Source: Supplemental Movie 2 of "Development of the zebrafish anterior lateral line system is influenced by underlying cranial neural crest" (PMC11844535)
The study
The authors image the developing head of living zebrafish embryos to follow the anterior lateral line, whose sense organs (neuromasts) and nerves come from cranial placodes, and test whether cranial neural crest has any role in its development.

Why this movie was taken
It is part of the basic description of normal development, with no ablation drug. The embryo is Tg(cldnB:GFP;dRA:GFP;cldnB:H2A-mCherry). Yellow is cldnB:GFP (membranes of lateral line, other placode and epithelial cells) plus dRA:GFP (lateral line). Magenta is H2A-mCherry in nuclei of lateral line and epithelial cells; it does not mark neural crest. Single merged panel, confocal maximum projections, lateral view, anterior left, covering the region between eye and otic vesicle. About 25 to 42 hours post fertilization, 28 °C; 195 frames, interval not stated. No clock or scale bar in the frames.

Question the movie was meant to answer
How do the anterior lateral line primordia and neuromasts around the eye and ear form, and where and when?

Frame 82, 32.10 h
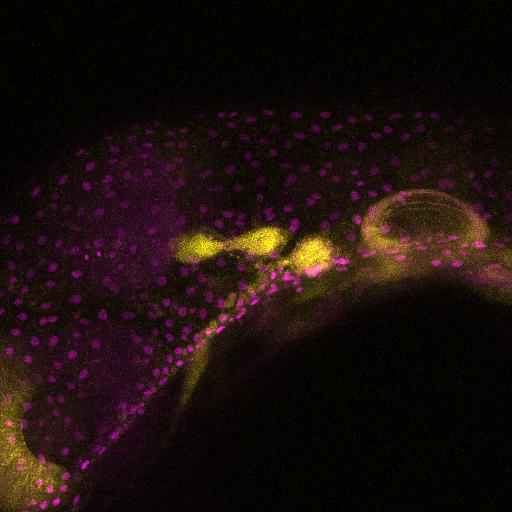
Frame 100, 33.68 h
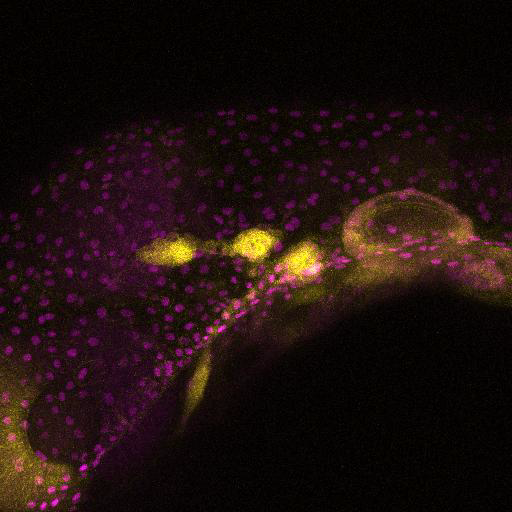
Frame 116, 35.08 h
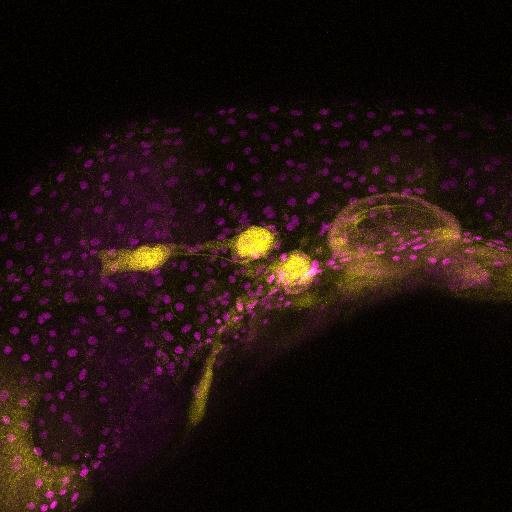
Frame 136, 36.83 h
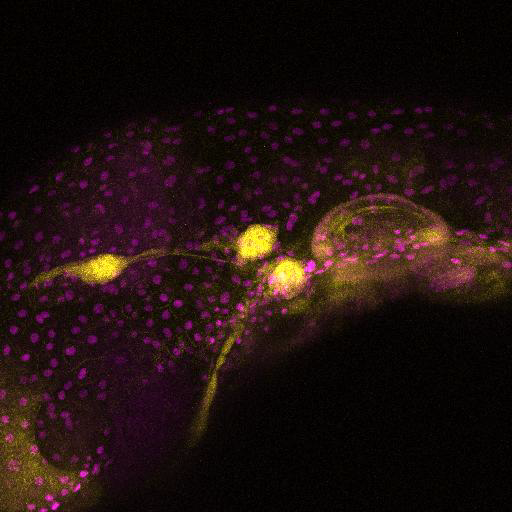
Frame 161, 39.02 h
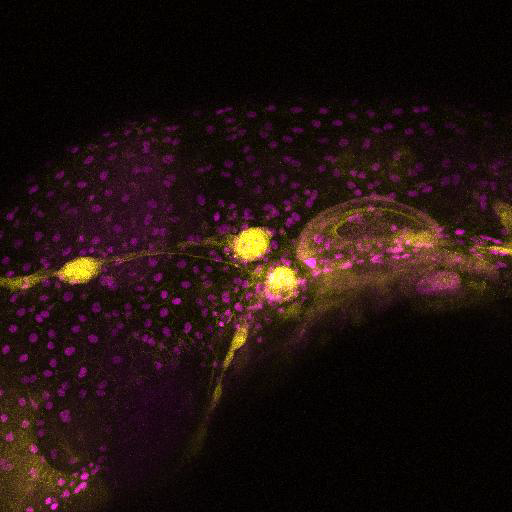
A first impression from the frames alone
The cluster slides forward and ventrally beneath the rear dorsal group, so the pair rotates steadily. At about 31 h the cluster lies behind the rear dorsal group and only slightly ventral to it. By 42 h it lies almost directly beneath it. The line joining them swings from roughly 20 to roughly 60 degrees, judged by eye on the sheets, and does so progressively at 33.7, 35.1, 36.8, 39.0 and 42.0 h. From 33.7 h the rear group barely moves in the field, the cluster moves forward more, and the ear moves most. Tissue in front of the ear therefore shortens in a graded way, rather than shifting as a block. My earlier notes treated cluster displacement as general drift, so the reference itself is moving and the migration ratios need revisiting. The two presumed otic proneuromasts may reach their final arrangement by tissue deformation, without migrating. Alternatively, the rear group is anchored to a different layer, or the cluster moves actively.

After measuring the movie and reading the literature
Two ear-side sense organs swing round each other
In one live zebrafish embryo the lower of two young sense organs in front of the ear slid forward and down relative to the upper one, turning the line between them by about 45 degrees in nine hours, much more than the tracked skin movement predicts; a second normal embryo showed a smaller turn in the same direction.

Limits first. The large swing is seen in one embryo. Head roll in depth cannot be tested without z-stacks, and the control embryo shows a smaller turn with real spreading.

Two sense-organ rudiments form in front of the zebrafish ear, labelled O1 (dorsal) and O2 (ventral) by the authors. In the main movie the line joining them turns from 18 degrees at 31.3 h to 61 degrees at 42 h. The first reader's estimate was right, but the turn is not steady: absent until about 33 h, about 8 degrees per hour until 36 h, then about 3. Projected separation stays at 43-50 pixels, so this pair swings rather than separates.

It is not drift, a splice, or in-plane rotation. Skin nuclei give an internal map of surface movement. Applied to the pair, that movement predicts only 16-29 degrees, against 61 observed. O1 hardly moves; O2 moves about 34 pixels forward and 26 ventrally, and a patch in the ear moves further. A graded rearrangement is supported. What carries it is untested: the nearest nuclei move the same way but less, and another embryo shows O1 and O2 in one 3-micrometre stack, so a simple deep-layer story is not established.

In the independent normal embryo O2, re-tracked, turns 75 to 88 degrees over 36.6-46.2 h while separation grows from 100 to 124 pixels; the adjacent ganglion turns 80 to 105. The head there rotates under 2 degrees. Direction therefore repeats in 2 of 2 normal embryos, size does not. Because the ganglion turns more, the confocal cluster may partly include it.

In the single neural-crest-ablated embryo, O1-O2 turns the other way, 60 to 44 degrees; head or skin rotation of -5.6 to +1.4 degrees does not account for it. This hints that neural crest or the tissue it builds matters, in 0 of 1 against 2 of 2 embryos: a lead only.

The paper states that O1 and O2 gradually shift apart and that the ganglion moves anteriorly, and its Figure 1 shows the turned pair. Figures 2, 3 and 5-8 contain no measurement of the turn. What is left is a quantified refinement: angle, timing and independence from tracked skin. The next tests are z-stacks in a head-based frame, and the same angle across the fixed control and ablated embryos.

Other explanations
1. Head roll or projection: about 15% as main cause. For: no z-stacks, constant projected separation, ear moves most. Against: skin nuclei show little coherent rotation; O1 and O2 lie in one 3 um stack in another 37 hpf embryo. Not excluded, because roll was not measured in 3D.
2. In-plane head rotation or drift: under 5%, measured and rejected in all three embryos.
3. Active crawling of O2: about 10%; neighbours move the same way but less; untestable here.
4. Mixed identity: about 25% that the confocal centroid is partly the ganglion (compatible with the best explanation). For: in SPIM the ganglion turns about twice as much as O2 and nerves converge beside the cluster. Against: the authors label it O2; it is compact, with strong nuclear label.
5. Tracking or display error: under 3%.

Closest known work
PMC11844535 (opened): nearest; same embryo; reports O1 and O2 shifting apart and the ganglion moving anteriorly. Left as new: the angle, its timing, constant projected separation at 32-42 h in this embryo, and the mismatch with tracked skin movement. PMC12824826 (opened, searched passages): lists O1 and O2 as homegrown, citing Iwasaki et al. 2020; no movement described in passages returned. Iwasaki et al. 2020 and Raible & Kruse 2000 were not opened, so prior description there is not excluded. Other search hits read only as titles and abstract openings.

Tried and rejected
First optical-flow head-rotation run gave no output; replaced by patch registration with a synthetic check. First SPIM control track followed the ganglion, not O2; O2 was re-tracked by patch following, checked on overlays, and is blurred before about 39 h and after 46 h. Nuclei within 17 px of either group were too few (about 3 per step). media-5 rejected as replicate (green correlation about 0.98). 3D roll cannot be tested: no stacks. Static angle counts in Figs 5 and 6 were not made because O1 and O2 are labelled in few panels and head axes vary.

